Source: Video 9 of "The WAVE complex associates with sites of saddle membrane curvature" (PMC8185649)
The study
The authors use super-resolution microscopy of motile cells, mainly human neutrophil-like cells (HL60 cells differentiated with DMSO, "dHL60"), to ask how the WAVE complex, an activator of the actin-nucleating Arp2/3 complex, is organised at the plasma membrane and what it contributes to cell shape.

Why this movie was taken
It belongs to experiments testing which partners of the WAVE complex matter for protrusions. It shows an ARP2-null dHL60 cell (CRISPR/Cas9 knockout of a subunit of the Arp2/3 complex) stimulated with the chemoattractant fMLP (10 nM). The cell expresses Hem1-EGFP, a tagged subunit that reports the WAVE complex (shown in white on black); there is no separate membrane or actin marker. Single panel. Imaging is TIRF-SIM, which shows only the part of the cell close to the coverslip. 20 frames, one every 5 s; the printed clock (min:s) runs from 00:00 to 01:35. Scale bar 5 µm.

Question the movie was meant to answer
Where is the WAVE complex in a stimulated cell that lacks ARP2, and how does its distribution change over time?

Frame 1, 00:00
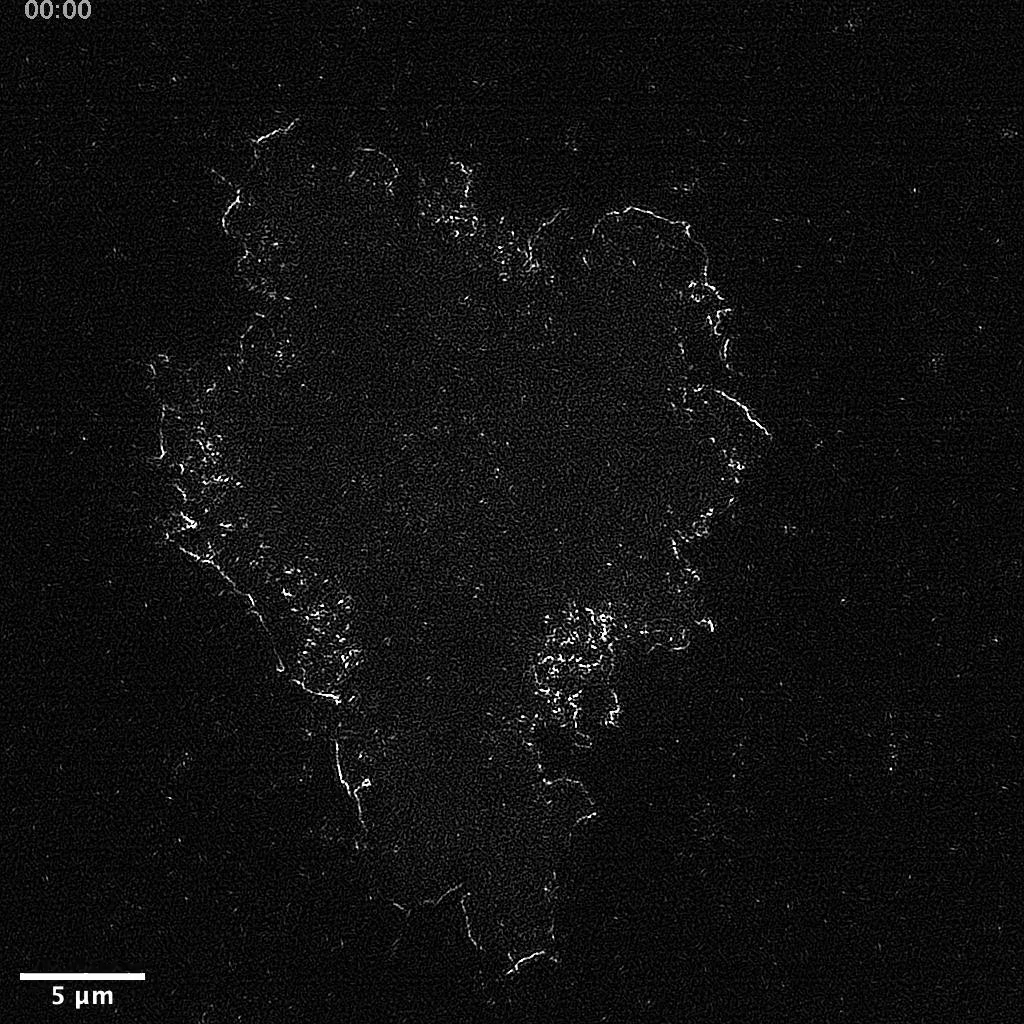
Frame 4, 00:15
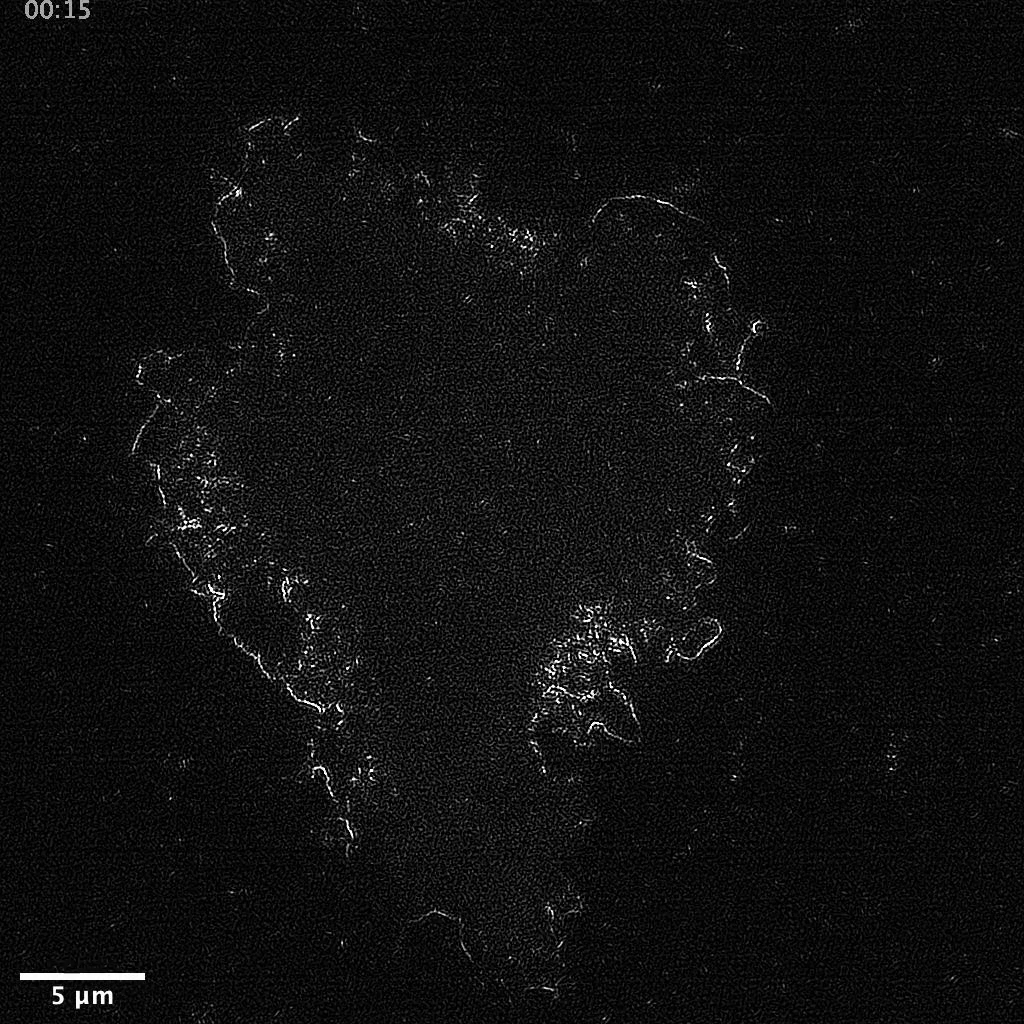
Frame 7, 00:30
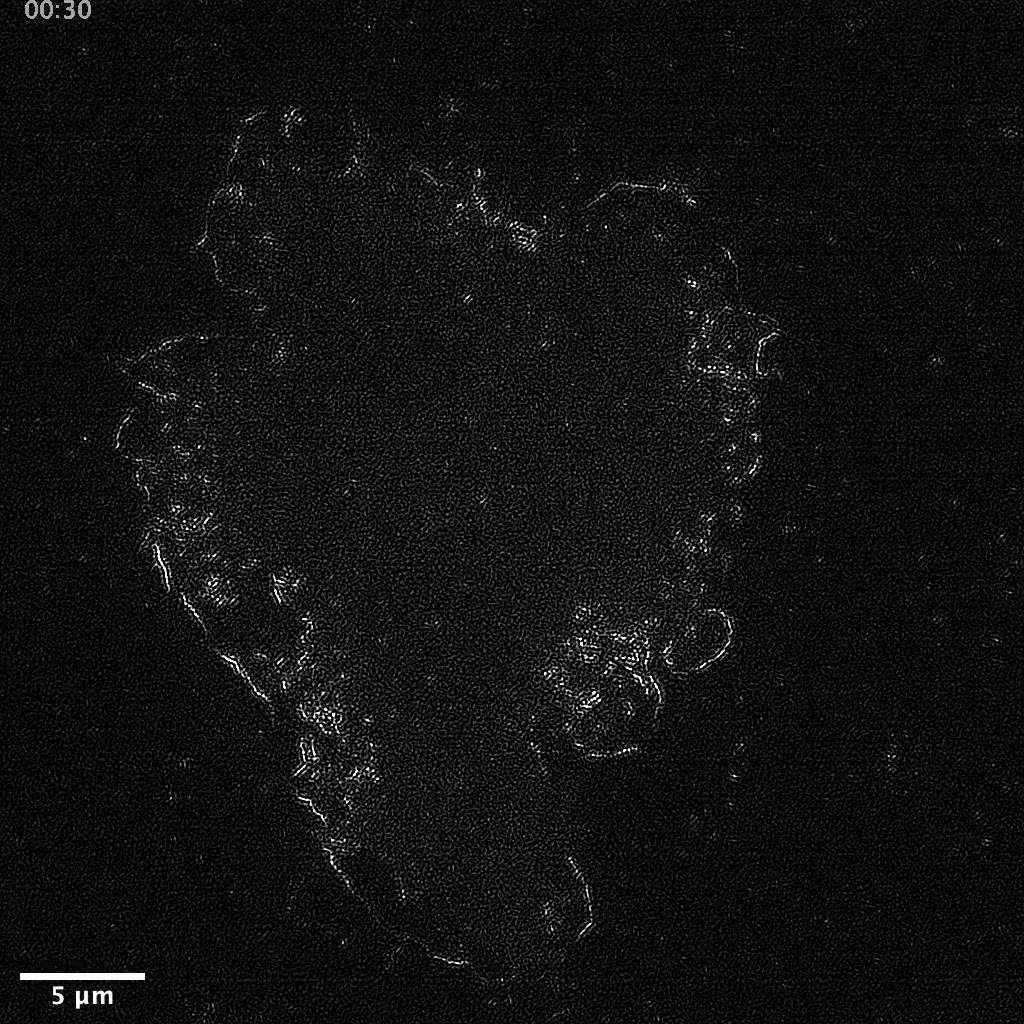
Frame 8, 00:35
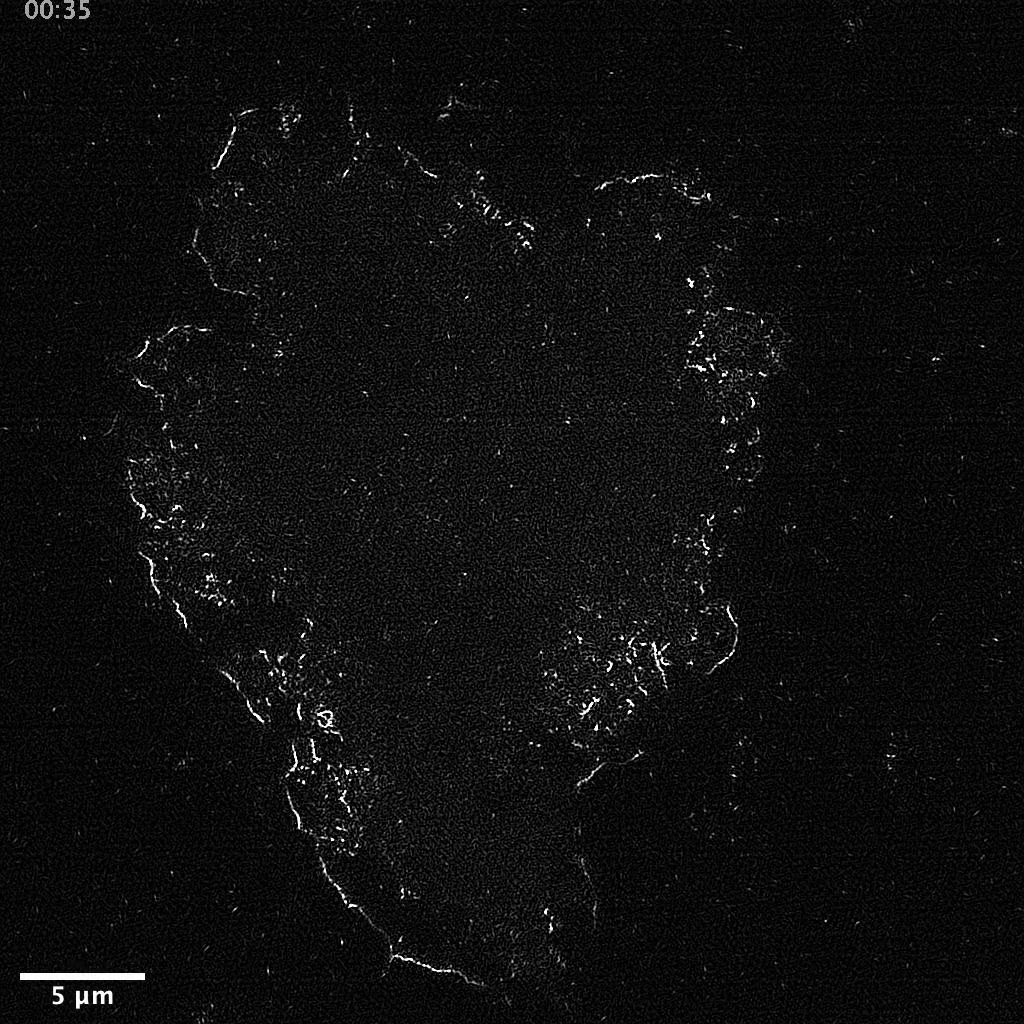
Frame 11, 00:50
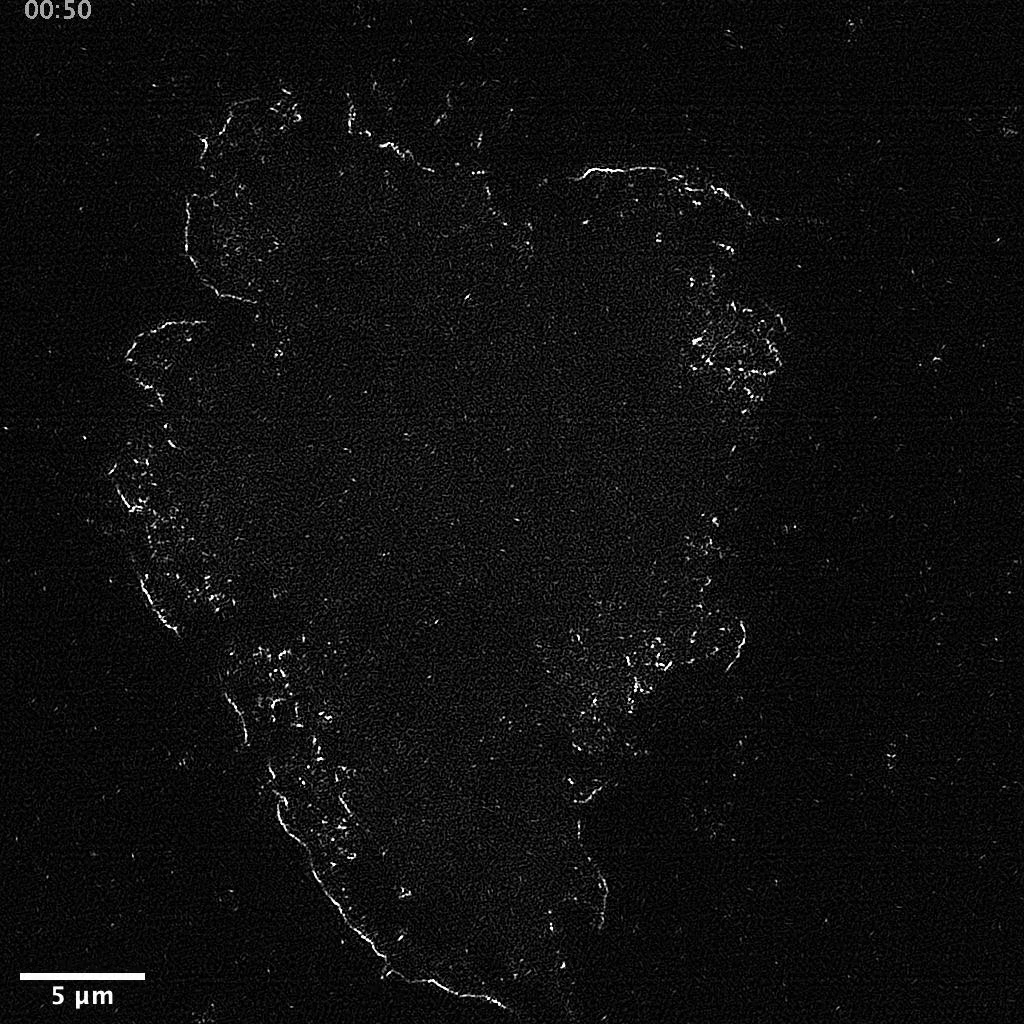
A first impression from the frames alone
WAVE-lined indentations fill out in three places but not in a fourth, although ARP2 is absent. Seen: Hem1 lines three inward notches, and each then flattens or bulges outward within about 10-25 s. A fourth inward-curving edge carries a Hem1 line for about 20-25 s, keeps its position and curve, then loses the line. Known: WAVE has been reported to prefer saddle-shaped membrane, which an inward-curved edge offers. One proposal is that WAVE-driven actin fills such lagging regions and smooths the front. Inference: WAVE recruitment to indentations, and perhaps the smoothing itself, may not need Arp2/3-branched actin. WAVE could promote linear actin there, or pressure and spreading could fill the notch while WAVE only marks its shape. The fourth edge shows that curvature plus WAVE is not sufficient.

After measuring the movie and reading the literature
Edge notches fill with little ARP2; cause untested
In one spreading neutrophil-like cell depleted of the branched-actin factor ARP2, three of three named edge notches lined by the WAVE complex filled (two of them cleanly readable), but across this cell's outline WAVE had at most a weak link to how fast inward-curved edge advanced, and a second ARP2-depleted cell barely filled its notches.

The tests that would show cause (WAVE, formin or myosin removal in ARP2-null cells, a membrane marker, more cells) could not be run. What follows is description of one cell.

That cell is spreading: its footprint grows from 544 to 815 um2 in 95 s. Three of three named notches end filled, two of them readably. Beside the tapered tip a V of Hem1 straightens by frame 6 and continues outward; its apex covers 3.5 um in 35 s while its fainter flanks cover less. On the right upper lobe a 0.6 um dent at frame 17 is gone by frame 20. The other notch disappears between frames 7 and 8, exactly where the image refocuses, so its filling cannot be timed. The fourth, inward-curved edge moves at most 0.3 um in 40 s; its Hem1 line brightens, then fades late rather than vanishing after 20-25 s.

Does Hem1 predict later movement? On flat and convex edge it does (rho 0.27 and 0.25 over 10 s). On strongly and mildly concave edge rho is 0.00 and 0.02. Hem1-poor and Hem1-rich notches fill similarly in three of four segmentations, and slightly less when Hem1-rich in the fourth. Against this reading, the mildly concave value sits just above its shift null, per-frame medians are slightly positive (0.04-0.12), and at 5 s the fraction of concave points advancing rises with Hem1 (0.61 to 0.69). So a weak WAVE effect is not excluded. The outline is partly drawn from Hem1, and outline noise alone makes dents seem to fill.

Other movies do not strengthen the case. The one other ARP2-null cell, in Video 7, barely fills its notches (7% per 10 s), and its concave edge is its slowest; the wild-type cell fills 40% and the WAVE-null cell 12%, with concave edge still outpacing flat edge there. That is one cell per genotype with a different marker. The ARP2 blot leaves a faint band.

The simplest account is that lagging edge catches up as this cell spreads, with WAVE marking advancing edge. The source already shows WAVE-edged sheets without ARP2 (Fig. 7E, F), plots WAVE at flattening regions of endothelial tunnels (Fig. S3C) and proposes that WAVE straightens lagging regions. Only the notch-level description in one ARP2-null cell is left as new. The reader's cautious claim, that notches lined with WAVE can fill when ARP2 is depleted and that WAVE plus inward curvature is not sufficient, survives for this cell; any role of WAVE in the filling is untested.

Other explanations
(1) WAVE at lagging saddles drives straightening without Arp2/3, for example by speeding filament elongation: 0.2. For: continuous Hem1 lines in notches 1 and 3; weak positive signals on concave edge; authors' model. Against: near-zero dependence of concave advance on Hem1; the fourth edge has a brightening line yet stays put. Untested. (2) Pressure, membrane tension or myosin fills notches and WAVE only marks the edge: 0.2 as sole engine; no marker tests it. (3) Focus or vertical motion, such as an overhanging sheet settling into the TIRF field: 0.1 overall, serious for notch 2, which fills at the frame 7-8 refocus. (4) Residual ARP2: the Fig. 7A blot shows a faint band in the ARP2-null lane, so 'without Arp2/3' may mean 'with little'; unresolved. These overlap and need not sum to one.

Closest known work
Nearest, opened: PMC8185649 (source) proposes self-straightening by WAVE at lagging saddles and shows WAVE-edged sheets without ARP2. What is left as new is only a description of individual notches, and of WAVE against concave-edge advance, in one ARP2-null cell. PMC6805013 (opened, passages): ARP2-null and WAVE-null dHL60 cells; ARP2-null cells lack the long fingers of WAVE-null cells and have impaired tension generation and Rac polarity; no notch-WAVE measurement in the passages read. PMC7882613 (opened, passages): Arp3-depleted fibroblasts; concave edges counted, lamellipodia abolished, spreading enhanced with many filopodia; no WAVE-notch kinetics in the passages read. PMC4072770 (abstract only): edge protrusion at similar rates when Arp2/3 is inhibited. Suraneni et al. 2015 (myosin-dependent advance of concave arcs in Arp2/3-lacking fibroblasts): cited in PMC7882613, content recalled from memory, not found by two searches; a lead only.

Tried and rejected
Notch-area script at full resolution gave no output; redone at half resolution. Hem1-filling correlations there: outside fingers -0.02, -0.11, -0.23 (p 0.009), -0.06; with fingers -0.05, -0.15 (p 0.048), -0.23 (p 0.001), -0.13. The negative ones are not claimed, as frames are not independent. Overall curvature-Hem1 correlation (rho +0.33) and lower median Hem1 on concave edge (1.7 against 2.4) not claimed as biology, because bright lines push the outline outward. Ridge tracker failed on notch 3; replaced by a row-wise edge read. Video 7 is not read as a genotype effect (1 cell each, other marker). Not done: wild-type Hem1 notch test; Video 8.

